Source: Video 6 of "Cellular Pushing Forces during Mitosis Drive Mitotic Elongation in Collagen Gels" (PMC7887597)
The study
The authors film single MDA-MB-231 human breast cancer cells dividing inside 3D type I collagen gels, and test how the cells and the surrounding collagen interact during mitosis.

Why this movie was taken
It is the protease-inhibition test. The cell was cultured in the gel for one day with a cocktail of protease inhibitors (marimastat, E-64, aprotinin, leupeptin) meant to block matrix metalloproteinases (MMPs), together with STLC to synchronise it in mitosis, then released from STLC and filmed live by confocal microscopy. Left panel: green is GFP-alpha-tubulin (microtubules), red is RFP-histone (chromosomes), white/grey is collagen fibres seen by reflectance. Right panel: computed map of matrix displacement from tracking the collagen (particle image velocimetry), with colour for displacement size and black arrows for displacement vectors; it is black in the first frame. No colour scale is shown. Displacements inside the cell body are filled in from surrounding values. Scale bar 10 µm. Frame interval not stated; no clock. Gel density is probably 1 mg/mL (from the related figure), but not confirmed for this movie.

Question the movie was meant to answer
When MMPs are inhibited, what do the cell and the collagen around it do during division?

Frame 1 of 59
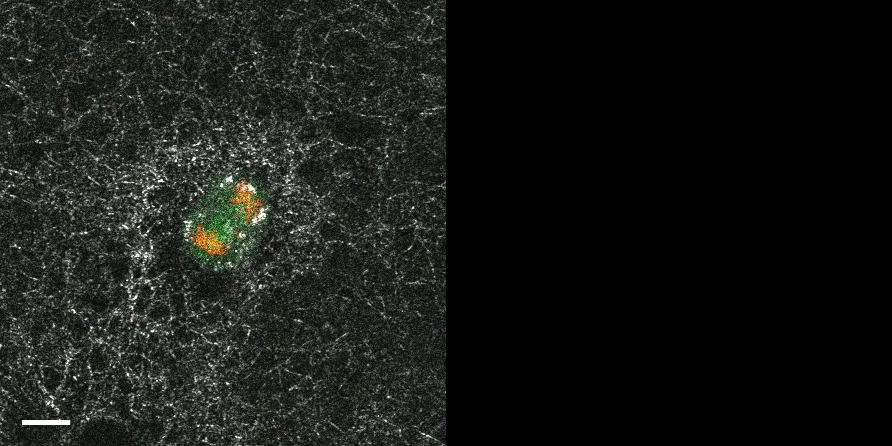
The cell has already separated its chromosomes and is in anaphase, probably late: RFP-histone marks two masses about 12 µm apart near opposite ends of a slightly elongated cell, with GFP-tubulin between and around them. STLC blocks the kinesin Eg5 and holds cells with monopolar spindles, so two separated sets imply that this cell rebuilt a bipolar spindle after washout. No clear cleavage furrow is visible yet.

Normally, anaphase spindle elongation pushes the poles apart, then an actomyosin ring pinches the cell in two. In a 3D gel, a lengthening cell should push collagen outward along the division axis, while a narrowing equator could draw in any fibres still attached to it. MDA-MB-231 cells can also use MMPs to cut surrounding collagen and make space. With proteases inhibited, the test is whether division still proceeds and whether the fibres must move to accommodate it.

Collagen forms a dense, uneven halo, about one and a half times as bright as the distant gel. Contraction alone can densify a fibre network in models (PMC11244807), so the cell may have gathered this collagen before filming without cutting it, although one frame cannot show that. A patchy dark gap separates the halo from the cell and is widest, about 5-6 µm, beyond the lower pole, where that end has fibre-poor room to lengthen into. The displacement map is blank, presumably because this is the reference state, so it says nothing yet about force.

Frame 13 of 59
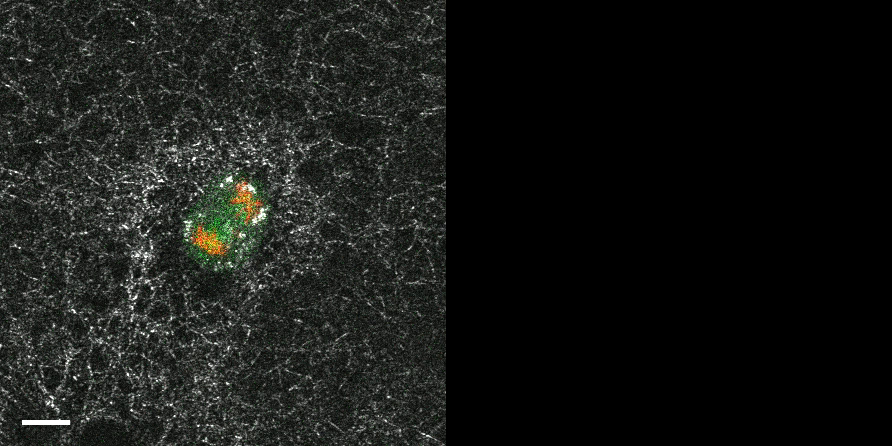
The cell shows no progress through division over this interval. Its two RFP-histone masses keep the same separation and outline, the GFP-tubulin between them is not reorganised, and no furrow has appeared. The surrounding collagen halo has not shifted either, and the displacement map is still blank.

This should not be read as an anaphase arrest caused by protease inhibition. In a living cell, small granules jostle and microtubules turn over within seconds. Here even the bright specks inside the cell and the fine grain of the signal stay in place, so these frames are most likely one recorded time point held on screen. Little or no biological time has probably passed, and the cell remains in its late-anaphase reference state. Whether it can elongate and furrow without MMP activity, and whether the collagen moves with it, is still untested.

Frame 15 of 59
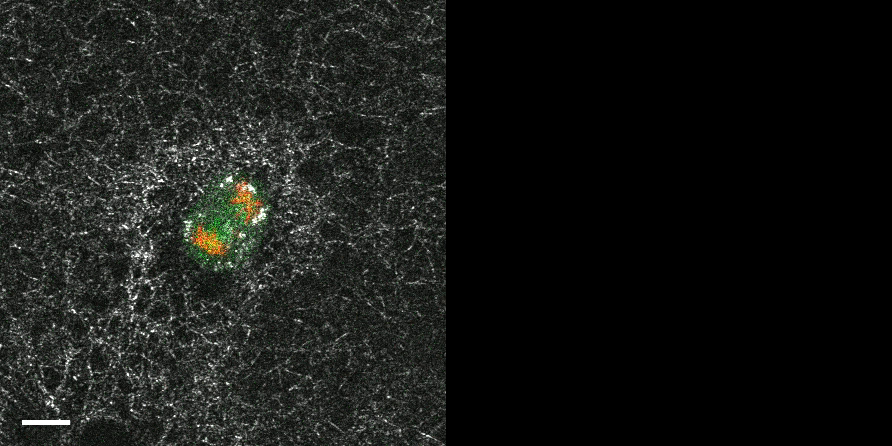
The cell has not moved on from its late-anaphase state: the two RFP-histone masses, the GFP-tubulin between them, the cell outline and the individual collagen fibres all stay in place, and no furrow has appeared. Even the bright specks inside the cell are unchanged, which supports the earlier reading that this is still the same recorded time point held on screen rather than a cell stalled by the protease inhibitors. The displacement map remains blank, so there is still no evidence on whether the cell pushes or pulls the gel as it divides.

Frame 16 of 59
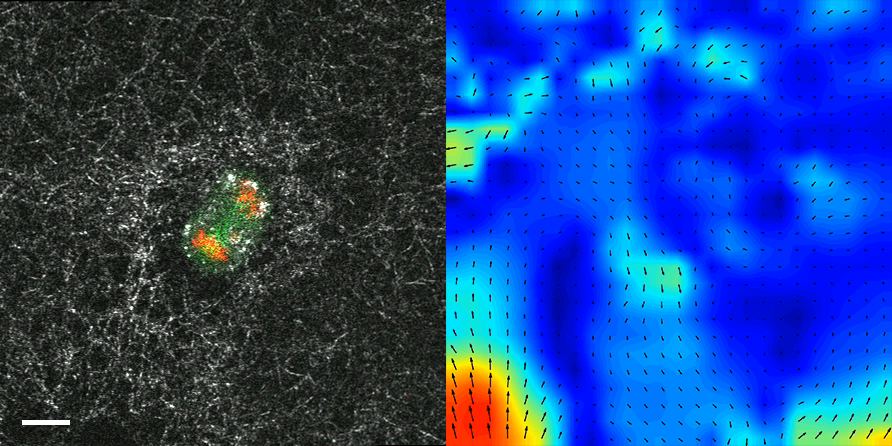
The cell has moved slightly further through late anaphase, so division continues with the protease inhibitors present. Its RFP-histone masses are about 1 µm further apart, the whole cell is about 2 µm longer, and the GFP-tubulin between the masses is slightly more concentrated, probably because spindle microtubules are bundling into a midzone. In dividing cells generally, such bundles help position the actomyosin ring. The waist may be starting to narrow, but no definite furrow is visible.

Cell and fibre positions now differ, supporting the held-time-point reading. The first displacement map shows only modest motion around most of the cell. One stronger patch straddles the edge of the lower pole, partly over the cell, where values are filled in; its arrows point away from the cell but oblique to the division axis. The fibres just beyond that pole have shifted outward by only about 0.15 µm and those beyond the upper pole show no matching push, so pushing by elongation remains tentative. The largest displacements lie at the field's lower corners, far from the cell. At one of them the fibres really have shifted, by about 0.3 µm, beside a rounded fibre-free space that could be another, unlabelled cell, so the gel is also moving for reasons unrelated to this division.

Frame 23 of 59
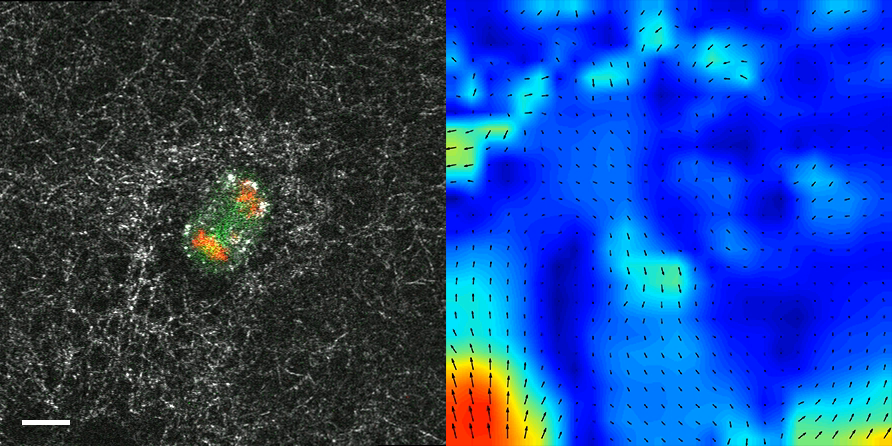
The cell stays at the same late-anaphase point. The RFP-histone masses keep their spacing and outline, the GFP-tubulin between them is not rearranged, and the waist has not narrowed further. Even the bright granules and individual collagen fibres are fixed, although they shifted at the last step. This is therefore most likely the second recorded time point held on screen, not a cell stalled by protease inhibition.

The displacement map is also unchanged, so the patch at the lower pole is still a single measurement of collagen movement. Its persistence here does not show that the cell is sustaining a push or that the gel is holding strain. If elongation is driving it, the next time point should show the poles moving further apart with collagen displaced outward along the division axis. Whether the cell can complete a furrow with MMPs inhibited remains open.

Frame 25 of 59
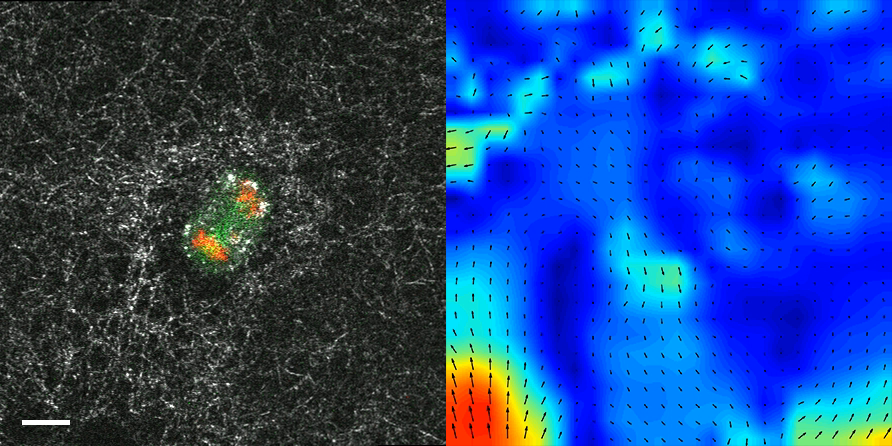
The cell remains in late anaphase, with its RFP-histone masses, midzone GFP-tubulin and waist unchanged. The collagen fibres and displacement map are also identical, so this is most likely still the second recorded time point. It gives no new evidence on whether furrowing can proceed with the proteases inhibited.

The small outward motion at the lower pole can be read in more than one way. The strongest arrows run clearly oblique to the line joining the two chromosome masses, while weaker neighbouring arrows fan outward, which would still fit a pole pressing on nearby fibres. However, a slight shift or rotation of the whole cell, or local gel drift, could produce the same one-sided pattern, and fibres some 25 µm further out have moved almost as far as those next to the pole. Elongation would be better supported if collagen moved outward at both poles while the chromosome masses separated further.

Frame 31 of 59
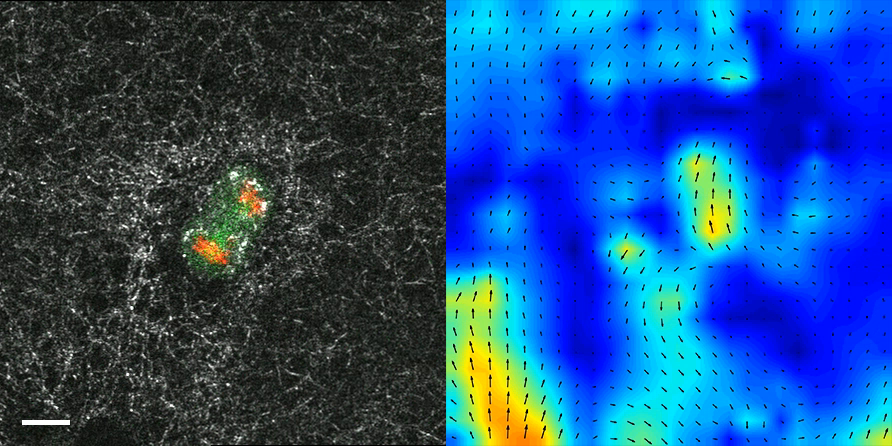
The cell is lengthening along its division axis with the protease inhibitors present, and a shallow furrow has begun. Its RFP-histone masses sit somewhat under 1 µm further apart, both cell ends reach further out, and the equator has slimmed to about 14 µm from about 16.5 µm at the start, with a slight indentation on each flank. This fits anaphase elongation followed by early contraction of the actomyosin ring.

The collagen response is still clear at one end only. Fibres just beyond the lower daughter have moved outward by about 0.2 µm, as expected if that end presses on them. The map shows an equally striking stretch of motion toward the upper pole, but it lies mainly over the upper daughter and along its flank; bright granules inside that daughter have moved nearly 1 µm the same way, while fibres just beyond the pole have moved less than 0.1 µm. That stretch therefore probably follows the cell itself, not the gel.

Weak arrows on the flanks of the equator point inward, which would fit fibres following a narrowing waist. The motion is only about 0.1 µm or less, however, and on the clearer flank it is no larger than the same-direction shift of collagen far from the cell, so drift could explain it. Strong motion also persists in the far lower corner.

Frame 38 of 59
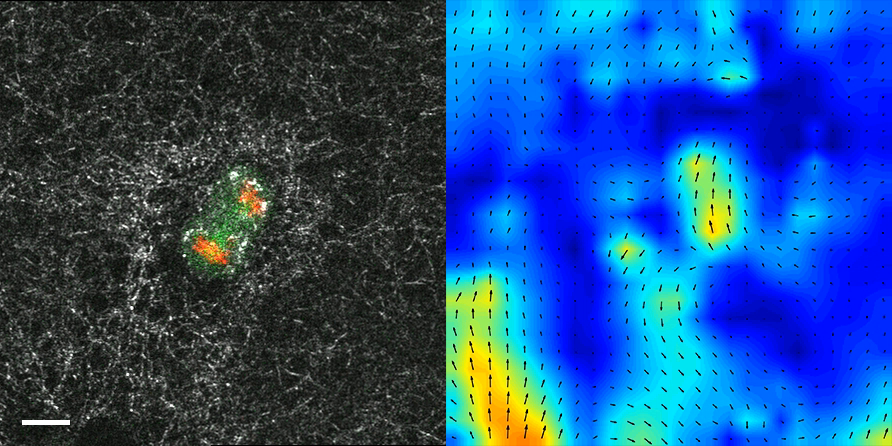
The cell makes no visible progress: its RFP-histone masses, midzone GFP-tubulin and shallow waist are unchanged, and so are the collagen fibres and displacement map. The bright granules inside it are fixed too, so this is most likely the third recorded time point held on screen. It shows neither an arrest caused by protease inhibition nor a sustained push on the gel.

The two ends of the cell differ in what they have done to the gel. Outward motion below and beside the lower daughter lies at least partly in the surrounding collagen, but the upper motion is strongest beside the equator and over the upper daughter, and fades quickly just beyond its pole. The upper end has advanced with almost no movement of the fibres ahead of it. The dark gap around the cell might let that end advance before it loads the fibres. Whether a furrow can close with MMPs inhibited is still open.

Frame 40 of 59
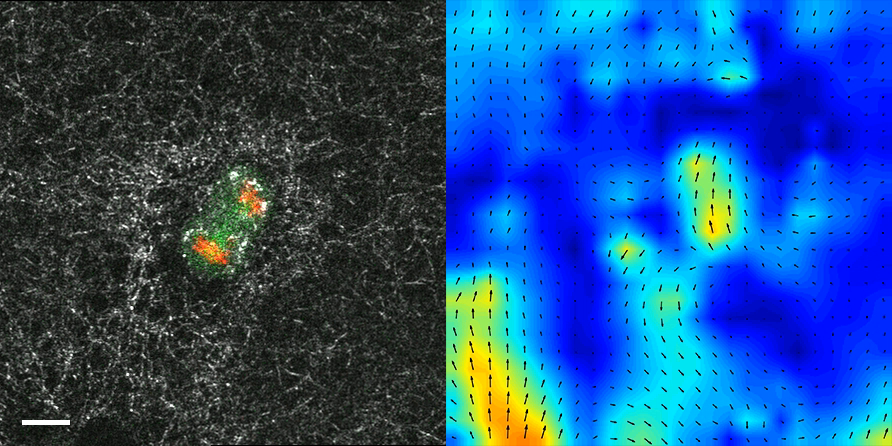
The cell is still at its elongated stage with a shallow furrow. The RFP-histone masses, the GFP-tubulin between them and the slight waist have not changed, and neither have the collagen fibres or any part of the displacement map. This is most likely still the third recorded time point, so it says nothing new about how fast the cell divides without protease activity, or whether the gel stays strained or springs back.

The evidence so far is that the cell has lengthened in two small steps with the inhibitors present and begun to narrow at its equator, while collagen beyond the lower daughter has moved outward by about 0.2 µm. Whether the equator can close remains untested. A deepening furrow with clear inward fibre motion on both flanks, beyond any drift of the distant gel, would support the idea that the narrowing equator draws collagen in.

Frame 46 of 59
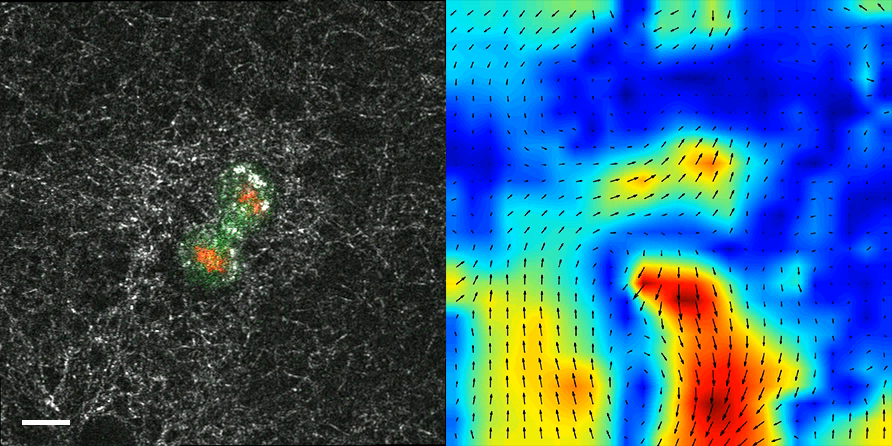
The cell has now furrowed deeply with the protease inhibitors present. Its equator has pinched to a GFP-tubulin-containing neck roughly 7-9 µm wide, about half the width of the two rounder daughters, probably through actomyosin ring contraction compacting the midzone microtubules. The RFP-histone masses are about 1.5 µm further apart and the cell is about 4 µm longer. The neck is still wide, so ring closure is unfinished, and abscission is not shown.

Collagen now moves more strongly at the lower end. The motion on the map begins over the lower daughter, where values are filled in, and continues beyond it along one side of the division axis; the fibres just below that daughter have moved outward by about 0.4 µm. The upper peak lies at the daughter's own edge, where granules inside the cell have moved about 1.6 µm toward the pole, while fibres just beyond the pole have moved less than 0.1 µm. This supports pushing on the gel at the lower end only. Furrowing can therefore proceed with the inhibitors present, although the inhibition itself is not measured here.

Equatorial inward pulling gains little support: fibres close to one flank have moved inward by about 0.15 µm, but the other flank shows no matching inflow. The gel some 25 µm below the cell has moved as far as the fibres next to it, beside a band moving the opposite way, so part of the lower motion is probably gel drift.

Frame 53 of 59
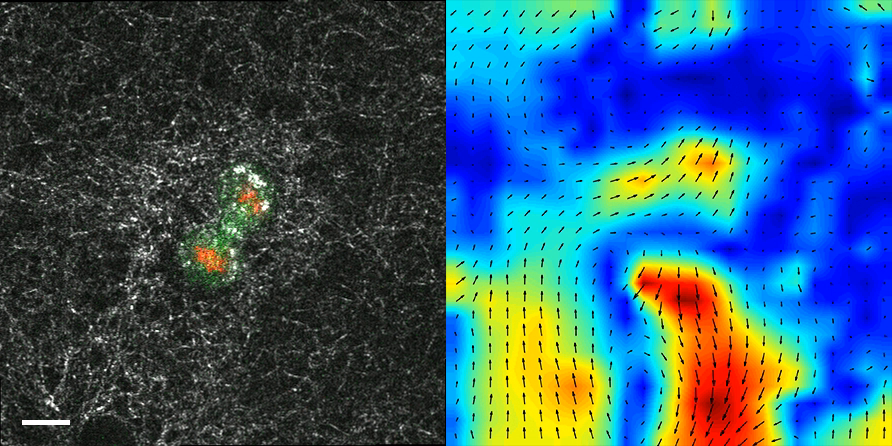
The cell shows no further progress: the two daughters stay joined by the same GFP-tubulin-containing neck, the RFP-histone masses keep their spacing, and collagen and displacement map are unchanged. Because the granules inside the cell are fixed too, this is most likely the fourth recorded time point held on screen. It says nothing about whether the furrow stalls, whether abscission follows, or whether the displaced gel relaxes.

The displacement map at this stage mixes gel and cell. Its upper peak sits at the daughter's edge and fades just beyond it, and its extension beside the upper daughter covers space from which the furrowing cell has withdrawn. At the other end most arrows run oblique to the division axis. The lower daughter probably does press on nearby collagen, but the size of that push is uncertain, because that daughter may also have shifted sideways and the gel itself has drifted.

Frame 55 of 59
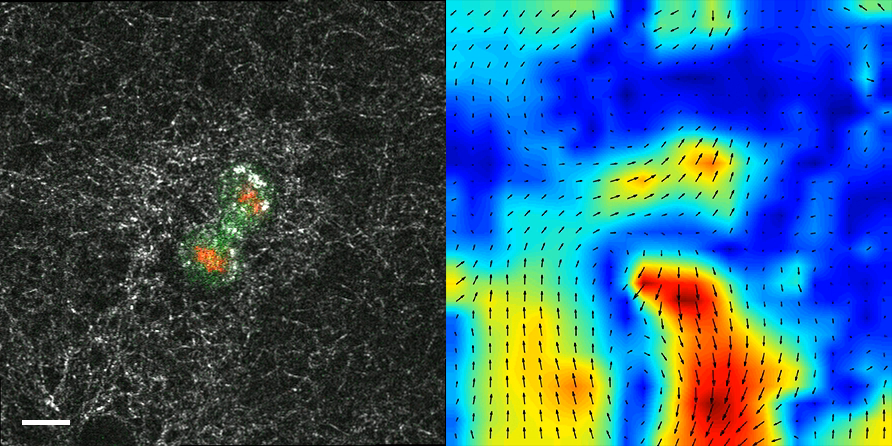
The cell stays at the same furrowed stage. The two daughters are joined by the GFP-tubulin-containing neck, still about half a daughter wide, and the RFP-histone masses, collagen fibres and displacement map are all unchanged. This is most likely still the fourth recorded time point, so it shows neither a stalled furrow nor abscission, and gives no sign of whether the gel holds its strain or recoils.

What the movie supports so far is limited to this one cell: with the inhibitors present, it lengthened and then furrowed while collagen beyond its lower end moved outward and fibres beyond its upper end hardly moved. That fits a cell making room partly by displacing fibres and partly by growing into fibre-poor space, but without an uninhibited cell alongside, it cannot show whether protease inhibition changed the push or slowed the division. Seeing the fibres return after division would point to elastic deformation; fibres staying displaced would suggest lasting rearrangement or continued loading by the daughters.

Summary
After STLC washout restores Eg5, a dividing cell can pull its chromosomes apart, elongate its spindle and close an actomyosin ring. In a gel, the lengthening cell must enter free space or move fibres. The movie has no clock and holds four recorded time points, so frame counts do not give rates.

In frames 1–15 the cell is already in anaphase, with two RFP-histone masses about 12 µm apart, and there is no displacement map. From frame 16 they separate by another 1 µm and GFP-tubulin concentrates slightly between them. From frame 31 the cell is longer and a shallow furrow has begun. By frame 46 it has furrowed to a GFP-tubulin-containing neck about half a daughter wide, with histone masses about 15 µm apart, and nothing changes afterwards. Fibres just beyond the lower end move outward by about 0.15, 0.2 and 0.4 µm at the three steps; those just beyond the upper end move less than 0.1 µm. Mitotic rounding, ring closure, abscission and gel recovery are not shown.

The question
The movie answers partly. With the inhibitors present, this cell elongates (frames 16–31) and furrows (31–55), so elongation and furrowing can proceed under this treatment. Collagen moves outward clearly only at the lower end; the upper motion on the map lies over the cell and its edge and probably follows granules inside it. Inward pulling at the equator is not clearly supported. The dense halo around the cell suggests it could gather collagen before division despite the inhibitors.

The size of the push is uncertain: by frame 46 gel about 25 µm below the cell has moved as far as the fibres beside it, so drift contributes. In the companion movie of another cell cultured for a day (Movie 5), fibres near both ends moved outward by about 0.15 µm, so the push here is of similar scale but one-sided. Inhibition is not measured, and single cells cannot show whether it changed division or displacement.

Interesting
1. The lower histone mass moves about 3.5 µm while the upper one moves about 1 µm, more than the few tenths of a micrometre by which distant collagen drifts. Unequal resistance from the gel or adhesion could anchor one daughter. Confidence is low to moderate, because the upper mass loses about a quarter of its signal by frame 46 and may be leaving the plane. Full z-stacks with embedded beads, and laser cutting of fibres at one end, would test it.

2. The lower daughter advances about 4 µm into a fibre-poor gap some 5–6 µm wide seen beneath the cell in frame 1. Space made before anaphase, perhaps as the cell rounded up, could lessen the need to push. Confidence is moderate, because reflectance misses steeply oriented fibres. Fluorescent collagen imaged in 3D from before mitotic entry would test it.

3. Strongly reflective granules cluster at the upper daughter's outer end and near the neck at frame 55, and might be inherited unequally. Since E-64 and leupeptin inhibit lysosomal cathepsins, they could be lysosomes holding undegraded collagen, but similar granules are abundant in the companion movies (Movies 1 and 5), so the inhibitors need not cause them. Confidence is low. Labelled collagen, a lysosome marker and untreated cells in full z-stacks would test it.

